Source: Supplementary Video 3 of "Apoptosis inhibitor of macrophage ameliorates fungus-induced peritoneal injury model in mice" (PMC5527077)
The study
The authors compare AIM+/+ and AIM−/− mice with zymosan-induced peritonitis, and test in culture how macrophages and mesothelial cells handle dead-cell debris, with or without a coating of recombinant AIM.

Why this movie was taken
It belongs to the culture assays with mesothelial cells from mouse parietal peritoneum, depleted of CD11b-positive cells. By the methods, living cells were stained with CellTracker Green CMFDA (green) and mixed with heat-killed human Met-5A mesothelial cells labelled with a Fixable Viability Dye (FVD660 in this assay; presumably the red here). Live imaging used an incubator fluorescence microscope (LCV110). Single panel; fluorescence appears overlaid on a grey transmitted-light image. Mouse genotype, AIM coating, frame interval, total duration and scale are not stated for this movie; no clock or scale bar is visible in the frames supplied.

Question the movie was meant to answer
How do cultured mesothelial cells behave towards dead-cell debris over time, and do they take any of it up?

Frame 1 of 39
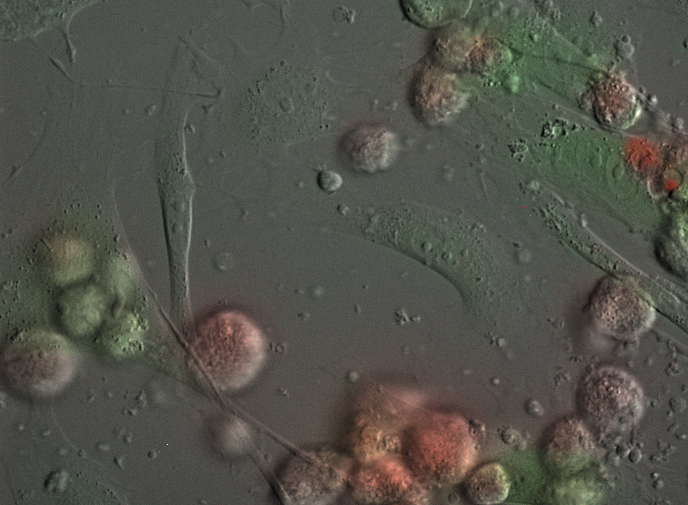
Mesothelial cells normally form the flat, slippery lining of the peritoneum, and here they are tested as part-time scavengers. Macrophages are the professional phagocytes, but CD11b depletion should have removed most of them, so any uptake would probably be the work of the lining cells themselves. Living cells cleave CMFDA with esterases and hold the product inside, while the viability dye binds amines throughout heat-killed cells whose membranes no longer exclude it. AIM is proposed to tag debris for clearance, but whether this debris carries it is not stated.

The culture starts sparse, without a closed epithelial sheet. Several living cells lie thinly spread, with nucleoli and perinuclear granules visible; others are elongated and send out long processes, a shape common in cultured mesothelium, though a few fibroblasts could be present. They hold CMFDA very unequally. Round, granular, viability-dye-positive bodies, most likely the killed cells, sit singly and in clusters, several touching the living cells, and small unlabelled fragments litter the substrate between. Compact, strongly labelled pieces border one CMFDA-rich cell. Contact is therefore already established in places, but some bodies lie above the focal plane, so overlap of the two labels cannot yet tell attachment from engulfment.

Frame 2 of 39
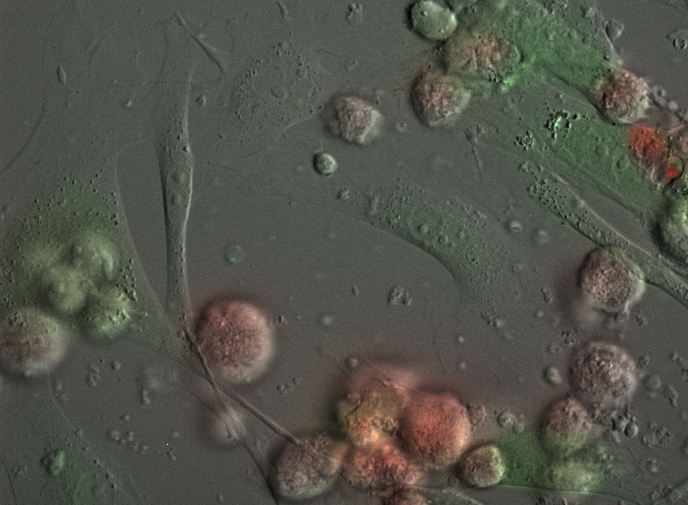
Living cells are moving and reshaping, one at the upper edge of view is probably dividing, and no uptake is visible yet. There, a large rounded CMFDA-positive cell, cut off by the edge of view, gives way to a smaller rounded lobe with a second one pressed against it, as when a mitotic cell cleaves; two rounded neighbours coming into view would look similar. Much of the apparent motion is a shift of the whole field, so what matters is movement relative to neighbours. The cell at the upper left has withdrawn its edge and process from view, as expected of actomyosin-driven motility in a culture with free substrate. The lone viability-dye-positive body slips a little further than the cells below it, so it is probably loosely held.

The upper CMFDA-rich cell and the bodies at its ends keep together while most of the field slides past them, a first sign that it carries them. Two of those bodies now appear as one granular mass more fully over the cell, bordered on one side by a CMFDA-rich margin. This could be closer adhesion, perhaps the cell pulling or folding around its cargo, but stacking in depth would look the same. The lobes above the left-hand cell have also rearranged. The compact, strongly labelled pieces stay at their cell's border, a persistent contact that still does not show internalisation.

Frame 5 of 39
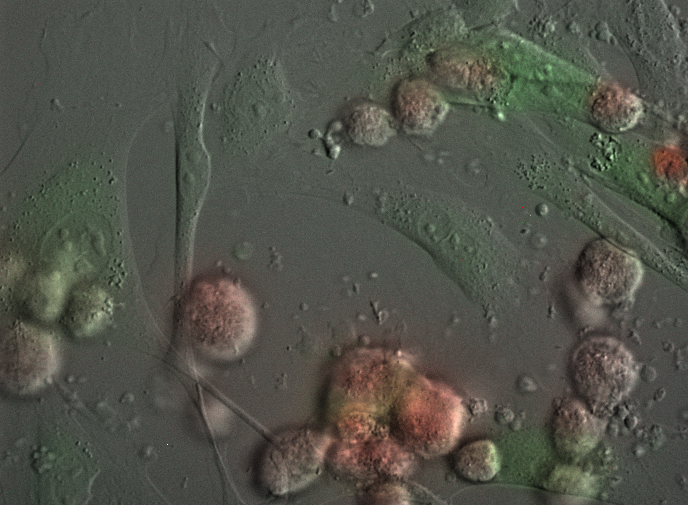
The living cells are starting to rearrange the debris around them, but no body can yet be called engulfed. The rounded CMFDA-positive cells at the top prove to be a touching pair; both flatten together into granular sheets with a shared border, as sister cells do when they re-adhere after cleavage. Division is therefore the likelier explanation, though late attachment of two neighbours is not excluded. The once-lone killed body closes on its neighbour, the gap between their centres shrinking by about a third, and now touches it, beside a small cell or fragment that has become lobed. The neighbouring CMFDA-rich cell narrows and brightens, probably because contraction thickens it, while its cargo becomes more elongated.

In the large lower cluster, CMFDA signal lies between dye-positive bodies that come into sharper focus, consistent with a living cell wedged among them. A thin ruffled sheet appears briefly at its margin, suggesting protrusive probing. At the left, lobes slide off a now visible nucleus, so those were lying above the cell. The compact, strongly labelled piece shifts with its cell's granules, suggesting firm attachment or uptake.

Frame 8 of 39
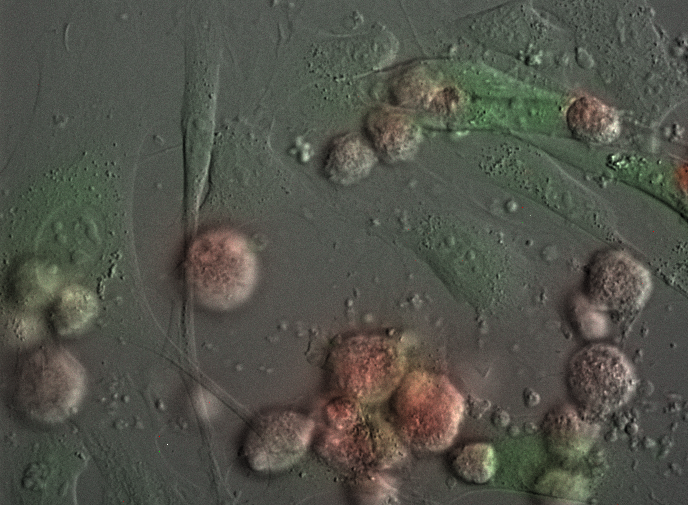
The living cells now move debris by moving themselves, which implies that several killed cells are held by adhesion. The spindle-shaped cell slides its cell body along its long axis, and the large dye-positive body beside it travels a similar distance in the same direction, faster at the end. That is consistent with towing by actomyosin contraction, although passive rolling remains possible. The two CMFDA-rich cells slide past each other, each keeping its cargo: the upper one carries bodies at both ends, and the lower one keeps its strongly labelled piece close to its granules.

At the upper cell's end, the merged mass resolves into a pale rounded body and a compact, dye-positive piece against the cytoplasm. The cell may be pulling off or enclosing a portion, but refocusing or rotation could look the same. In the lower cluster, dark granules now overlie one killed body, hinting at living cytoplasm spread across it. The lobed fragment separates from its killed neighbour, so that contact was weak. Complete engulfment is still not shown.

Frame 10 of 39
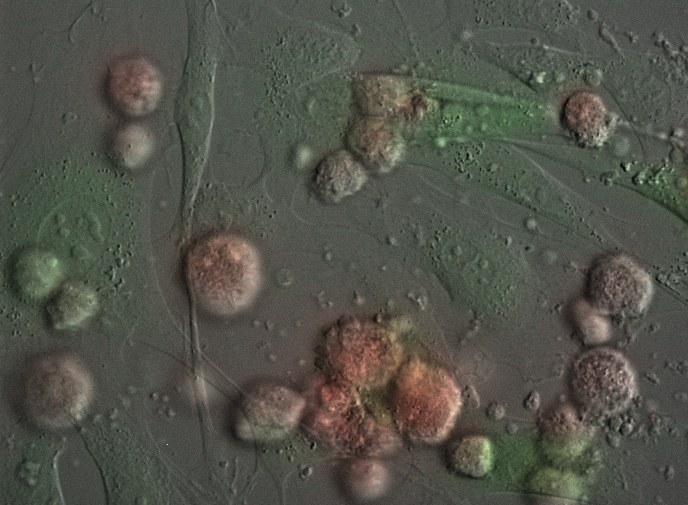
The living cells now show which contacts hold. The upper CMFDA-rich cell glides away from the killed body at its right end, opening a gap, while the pale body and compact dye-positive piece at its other end travel with it. Actomyosin traction probably broke the weaker attachment as the cell's end retracted; so my earlier reading that it carried cargo at both ends holds only for one. The retained piece may be firmly bound or partly enclosed.

Two rounded bodies, one clearly dye-positive, arrive abruptly between the left-hand cell and the spindle-shaped cell, then shift slightly. They probably drifted in from the medium, so loose debris still circulates. At the left, one lobe leaves the group and the killed body below loses contact.

In the lower cluster, the adjoining body becomes lemon-shaped toward its neighbours, and CMFDA-positive granular cytoplasm shows beneath it. A living cell is probably pulling or spreading there, but rotation could contribute. No complete engulfment is visible.

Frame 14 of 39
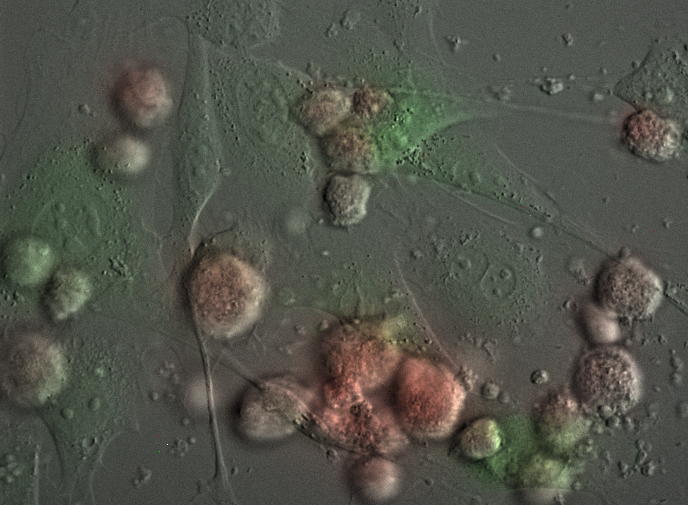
The living cells are now gathering their cargo by contracting. The upper CMFDA-rich cell pulls its body in against its group of killed cells, leaving a long, thin tail toward the body it abandoned, while the attached bodies travel and rotate with it. Its CMFDA signal brightens, probably because the cell has thickened. The compact dye-positive piece now looks rounder and separate at the cell's edge, which argues for adhesion more than completed uptake. The other CMFDA-rich cell leaves the field with its labelled piece, so its fate is lost.

Beside the spindle-shaped cell, granular cytoplasm gathers into a ruffled collar along one side of the large killed body. This suggests that a second living cell lies beneath it, so my towing account may have credited the wrong cell. The collar could begin a phagocytic cup or be a retracting margin; it does not encircle the body.

At the lower cluster, CMFDA signal fades between the bodies as a thin granular sheet appears outside, so the wedged cell is probably moving out.

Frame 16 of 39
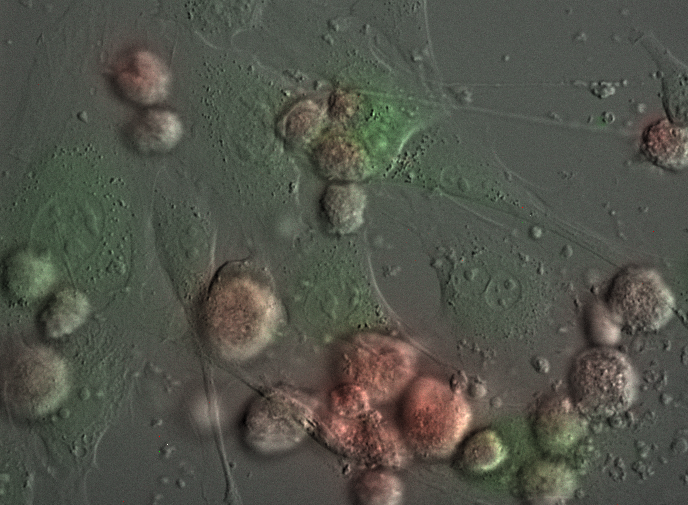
The wedged living cell frees itself from the lower cluster, confirming the exit suspected earlier. Its granules leave the killed bodies, its nucleus becomes visible as it flattens beside them, and it forms a smooth concave edge, typical of tension along a contractile margin. The dye-positive bodies stay outside it with no obvious loss of bulk, so prolonged contact has not led to whole-body uptake here; small bites would be hard to exclude.

The spindle-shaped cell holds still, then abruptly draws its body and upper end toward the large killed body, probably when rear adhesions released. That body moves much less than the cell, which weakens simple towing. The collar thins into a sharp-edged rim along part of it: a membrane sheet pressed against the cargo, but not a closed cup.

The loose pair above pivots into the vacated space, remaining weakly held. The upper CMFDA-rich cell keeps its bodies at its edge.

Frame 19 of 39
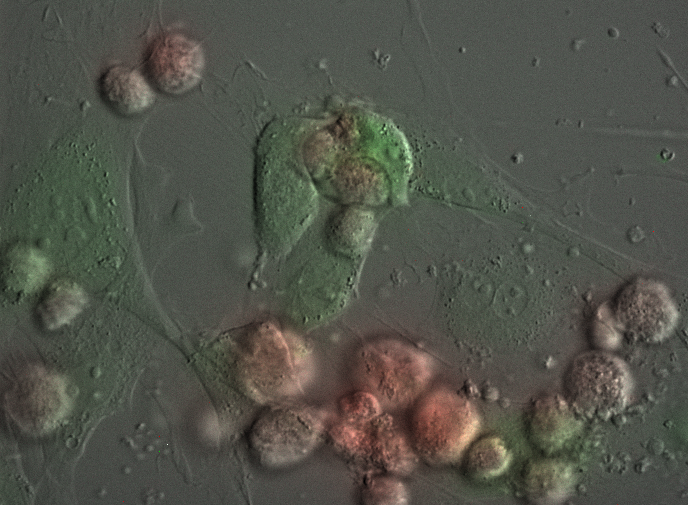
The living cells switch from spreading to strong local contraction, and three of them now converge on the upper group of killed bodies. The cell freed from the lower cluster shortens first, its CMFDA brightening as it thickens, and stays under the lowest body. The thin cell on the group's left then gathers into a compact crescent, leaving a beaded trailing strand, probably a retraction fibre. The original CMFDA-rich cell rounds along the opposite side. Together they border the bodies, but body outlines remain distinct and no single cell visibly encloses them, so this is collective gathering rather than proven uptake. The flat nucleolated cell to the right stays spread, which argues against a general stress response, though local light damage or rounding before division remains possible.

The large killed body now moves with the shrinking spindle-shaped cell until it meets the neighbour below, so towing regains support. A membrane fold sweeps across the body's upper surface, probably a sheet spreading over it, still without visible closure.

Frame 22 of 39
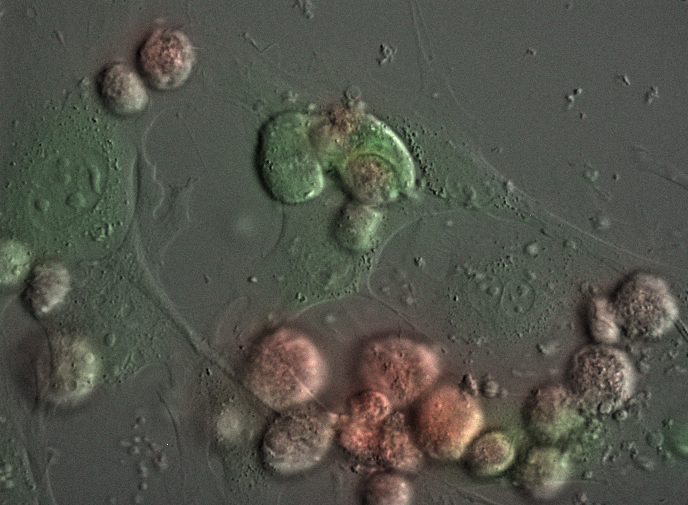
The contracting cells now split in behaviour: one rounds up, one hugs its cargo, and one spreads again. The crescent cell quickly withdraws its lower end, then holds a compact, CMFDA-bright shape against the killed bodies, probably because its rear adhesions released; rounding before division or injury remains possible. Its partner thickens into a curved arm around the lower body, which sits in a sharply bordered pocket. This is the most cup-like contact so far, but closure is not visible. The cell beneath the group flattens again, its nucleus visible and its margins concave between anchored points, so its shortening was reversible.

At the large killed body, CMFDA-positive cytoplasm withdraws and the body becomes rounder. The supposed membrane fold straightens into a thin strand sliding across it, so my spreading-sheet reading now looks wrong; a taut edge or retraction fibre fits better. At the left, a killed body shifts inward as the nearby cell's lower margin retracts, consistent with adhesion-based towing.

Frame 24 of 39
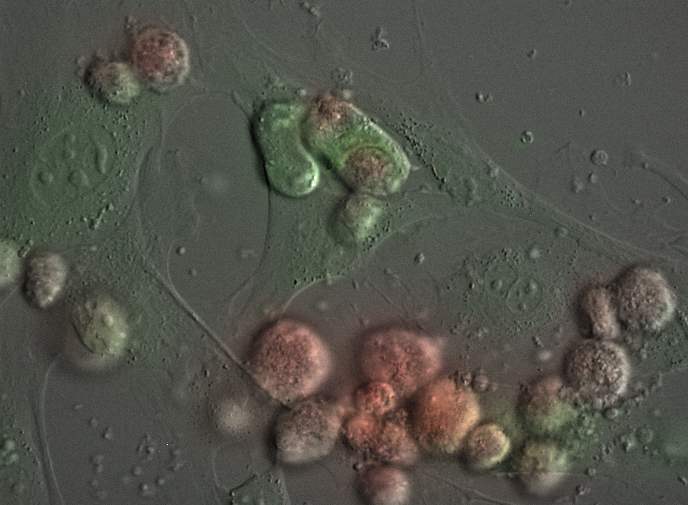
The curved living cell now holds its killed body more completely: its CMFDA-positive outline has lengthened, and the body lies within one smooth contour, with cytoplasm also along its lower side. This is the strongest candidate for engulfment so far, probably a cup advancing on actin, but cytoplasm lying above or below the body could give the same view. The upper dye-positive piece stays at that cell's edge. Its compact neighbour changes from a rounded body into a smooth, elongated, slightly bent one, still CMFDA-rich along its length. A rounded cell lengthens like this in anaphase, and also when it starts to re-spread, so division remains open.

Beside the left-hand cells, the killed body shifts inward across the spread cytoplasm, faster in the second step, while the adjacent killed body hardly moves. Adhesion to a retracting cell surface is the likely pull, though rolling is possible. The long process near the large killed body thins and straightens, as under tension, and the strand across that body disappears, further evidence against a sheet engulfing it.

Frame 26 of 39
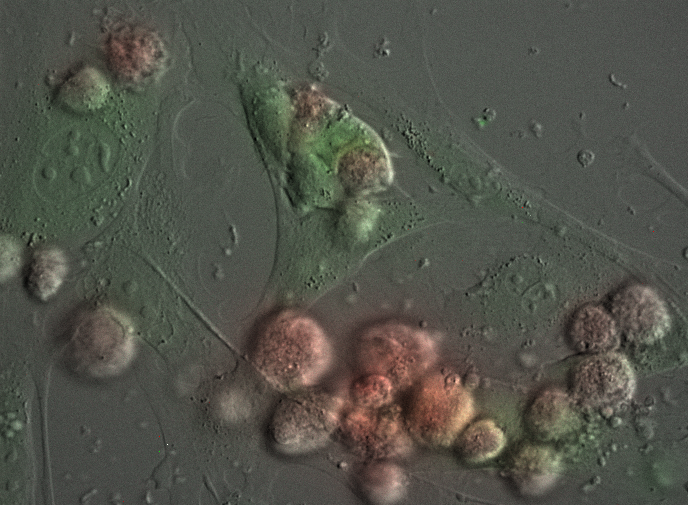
The compact cell on the left of the upper group divides. Its smooth, elongated body pinches in the first step into two CMFDA-bright lobes joined at a narrow neck, where the CMFDA signal falls to about half that of the lobes, as expected when an actomyosin ring cleaves a cell. In the second step both lobes flatten into granular cytoplasm with angular edges and a visible border between them. The retraction, rounding, lengthening and pinching therefore read as one mitotic sequence rather than injury. Chromosomes are not labelled, so this rests on shape, and a persisting thin bridge cannot be excluded. The cell divided while pressed against killed cells, and neither lobe visibly encloses one.

Its curved neighbour keeps the killed body in its pocket but does not strengthen the case for engulfment: CMFDA remains as an arc on the inner side, while the outer edge thins to a narrow rim.

The two killed bodies above the large left-hand cell travel sideways over it and come closer to its nucleus, which stays nearly put; they were probably carried by its membrane or rolled across it. The killed body below loses its CMFDA-tinted, lobed overlay and looks rounder, suggesting that cytoplasm withdrew or that the body turned. The lower cluster largely holds its arrangement.

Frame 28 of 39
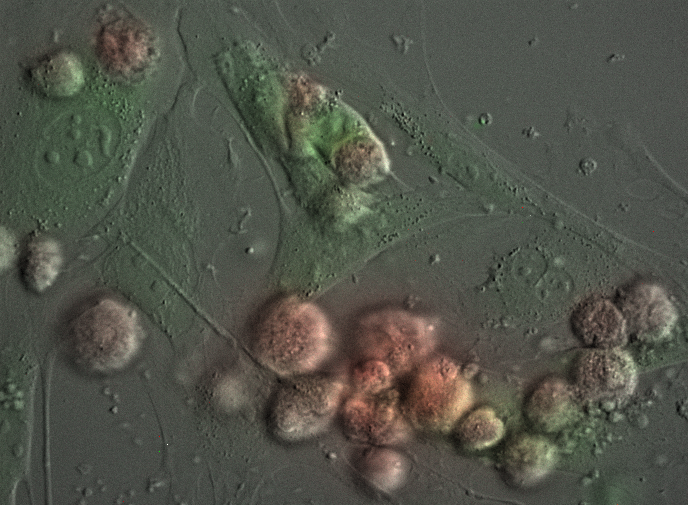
The two daughters beside the upper killed-cell group re-adhere end to end. The upper one lengthens into a flat strap along the debris, while the lower one keeps its own oval outline and a border against its sister, and spreads toward the pale body beneath. That body loses its round outline against granular cytoplasm; the lower daughter may be covering it, though refocusing could look the same.

The curved cell keeps both dye-positive bodies but shows no progress toward closure. Its CMFDA-rich cytoplasm concentrates between them into a concave bridge, while the pocketed body sits plainly at the outer edge, still full-sized. That favours tight adhesion or a stalled cup over the engulfment I suggested earlier.

Above the large left-hand cell, the smaller body moves on past the nucleus and slightly outward, faster than its dye-positive neighbour, and separates from it, so the pair was not firmly joined. The lower cluster barely changes, with the triangular cell's narrow tip still against its large killed body.

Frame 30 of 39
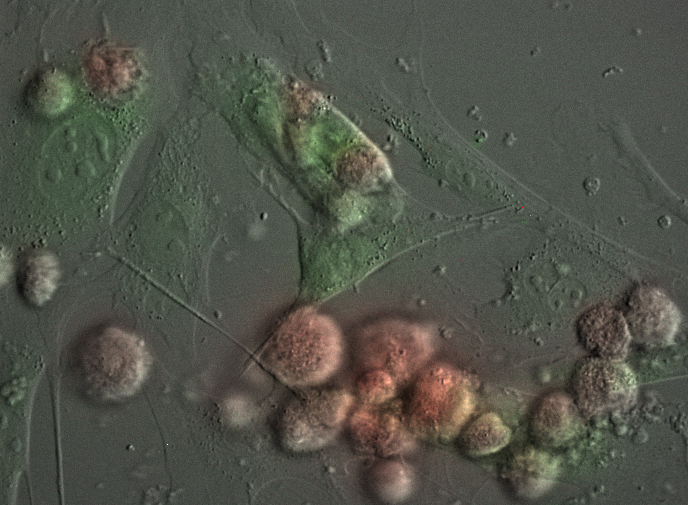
The living cell beneath the upper group contracts again, and most of the change comes in the second step. Its CMFDA-rich sheet narrows toward the group, its side turns smooth and concave, and its signal brightens, probably because it is thickening. The tip near the large killed body tapers, leaving a taut strand past that body, probably a retraction fibre exposed as the margin withdrew. The killed body looks pointed where the strands cross its edge, but it does not follow the retracting cell, so this looks like edge tension rather than towing.

The two daughters keep spreading in opposite directions: the upper one extends away from the debris, and a thin CMFDA-positive margin of the lower one appears beyond the pale body, consistent with partial covering. The curved cell's pocketed body remains distinct and full-sized, so uptake is still unproven.

Above the large left-hand cell, both killed bodies shift back a little toward the nucleus. They touch in the first step and stand slightly apart again in the second, so their contact is loose and reversible.

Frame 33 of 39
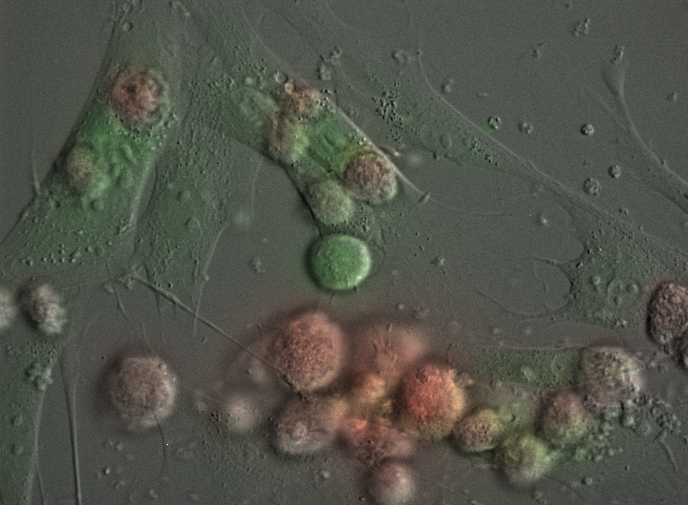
The living cell beneath the upper group rounds up completely, collapsing quickly to a dome on a narrow tether and then becoming a smooth, CMFDA-bright sphere fringed by short fibres. Retained dye and the absence of blebs argue against lysis, and the earlier division nearby makes rounding for mitosis likely, though simple detachment looks similar. In other adherent cells, focal adhesions are dismantled at mitotic entry (PMC9106588). It leaves the large killed body outside, full-sized, so their long contact ended without whole-body uptake.

On the right, a CMFDA-positive cell slides beneath a killed body that barely moves, so touching a motile cell is not enough for towing. The two bodies above separate from it and travel away with the flat nucleolated cell, whose trailing margin becomes scalloped as it retracts.

The large left-hand cell narrows while its pale body moves inward beside the nucleus, consistent with surface transport or uptake; depth remains unresolved. The pale body on the lower daughter regains a clear round outline, with that cell's granular sheet and taut margin around it, so my suggestion of progressive covering now looks wrong. The upper daughter draws its nucleus-bearing part away from the debris.

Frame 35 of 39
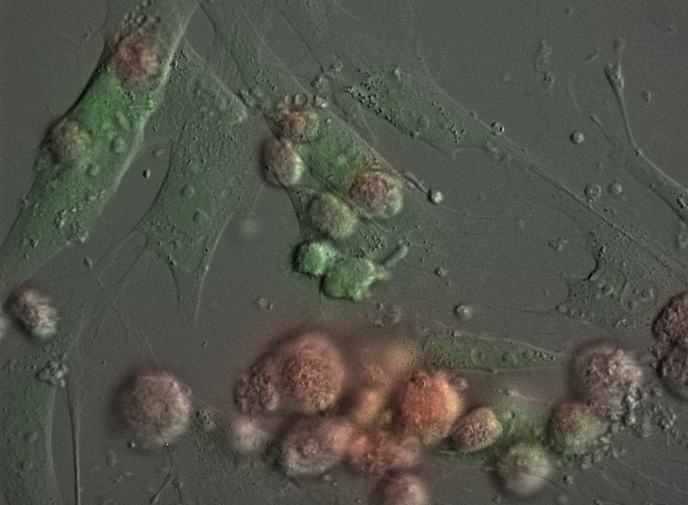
The rounded living cell divides, so the rounding was preparation for mitosis rather than detachment, and this is at least the second division beside the debris. Its smooth sphere elongates and becomes waisted, then resolves into two CMFDA-bright lobes joined at a narrow neck, as expected when an actomyosin ring cleaves the cell. The knobbly surface and rod-like projection are probably cortical blebs or early re-spreading. Both lobes keep CMFDA, and neither visibly carries a killed body.

The upper daughter of the previous division pulls away from the debris and, in the second step, leaves a clear space beside it, which confirms that the two sisters are separate cells. A killed body it partly overlapped now stands out as a full-sized sphere beside the lower sister, so that was contact or covering rather than uptake. The large left-hand cell contracts into a narrower strip, and the pale body beside its nucleus now bulges from the near margin of the strip; this favours surface attachment over internalisation. The CMFDA-positive cell beneath the right-hand killed body slides back out, leaving it behind.

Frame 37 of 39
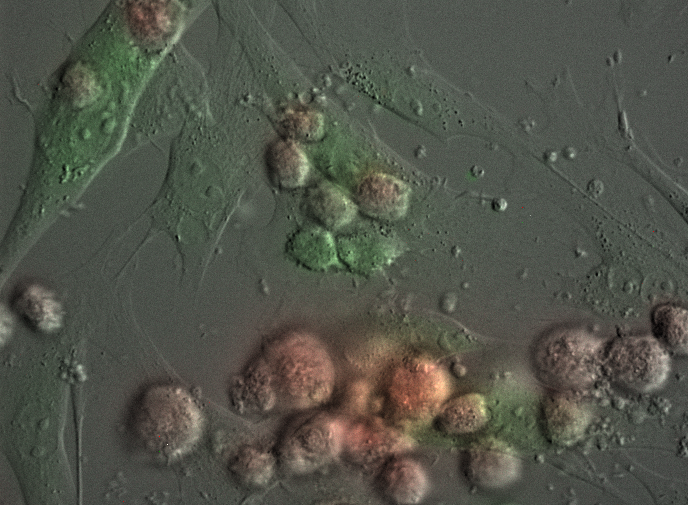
The dividing cell has finished cleaving, and its daughters are re-adhering side by side. Their cortex blebs vigorously, and then both settle into flattened, granular sheets with ruffled edges and a sharp mutual border. As adhesion rebuilds, the rounded cortex probably relaxes into spreading lamellae. A thin intercellular bridge could persist, so final abscission is unproven. Both retain CMFDA, and no obvious killed body is enclosed in either.

At the lower cluster's upper edge, the tapered living cell shifts toward the brightest dye-positive body, mostly in the first step. The large killed body at its tapering end and a second beside it follow the same way, further than most of the cluster. This fits towing through the attached tip, although drift could bring loose bodies in.

The large left-hand cell retracts its lower margin and widens around its nucleus. Its two killed bodies move further up the cell than the nucleus does, and the pale one returns from the edge at full size, supporting transport on the surface rather than completed uptake.

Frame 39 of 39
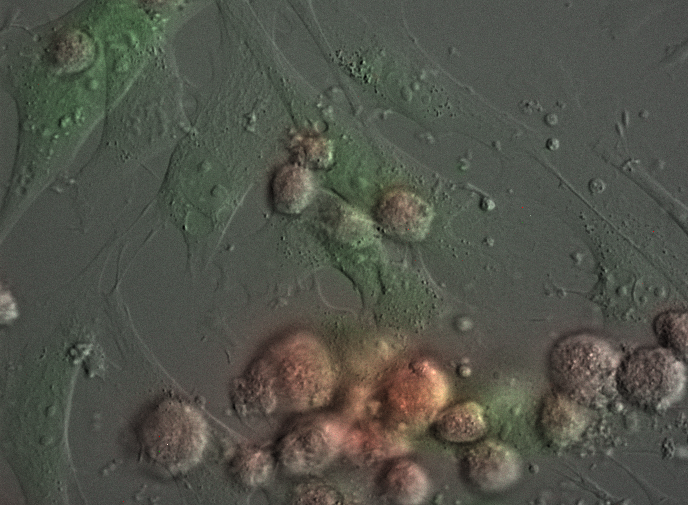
The two daughters spread into thin sheets, one after the other. The right-hand daughter flattens first and extends toward the lower cluster, while its sister stays compact, then lengthens beside it. Their CMFDA signal dims, probably because the cytoplasm thins rather than because dye leaks, and the fine curved strands beside them suggest edges under tension. Their line of contact persists, so abscission remains undecided.

The upper killed-cell group shifts together toward the spreading daughters, while the lower cluster barely moves, consistent with towing by attached living cells. The pale body becomes blurred and flattened against CMFDA-positive cytoplasm. This could be covering or early engulfment, but the same body looked covered before and then regained its outline. The large left-hand cell moves away with its pale body still round and full-sized.

By the end, living cells have gripped, gathered, carried and released killed cells, and at least two have divided among them. Whole-body uptake is never clearly shown; small bites or hidden internalisation remain possible.

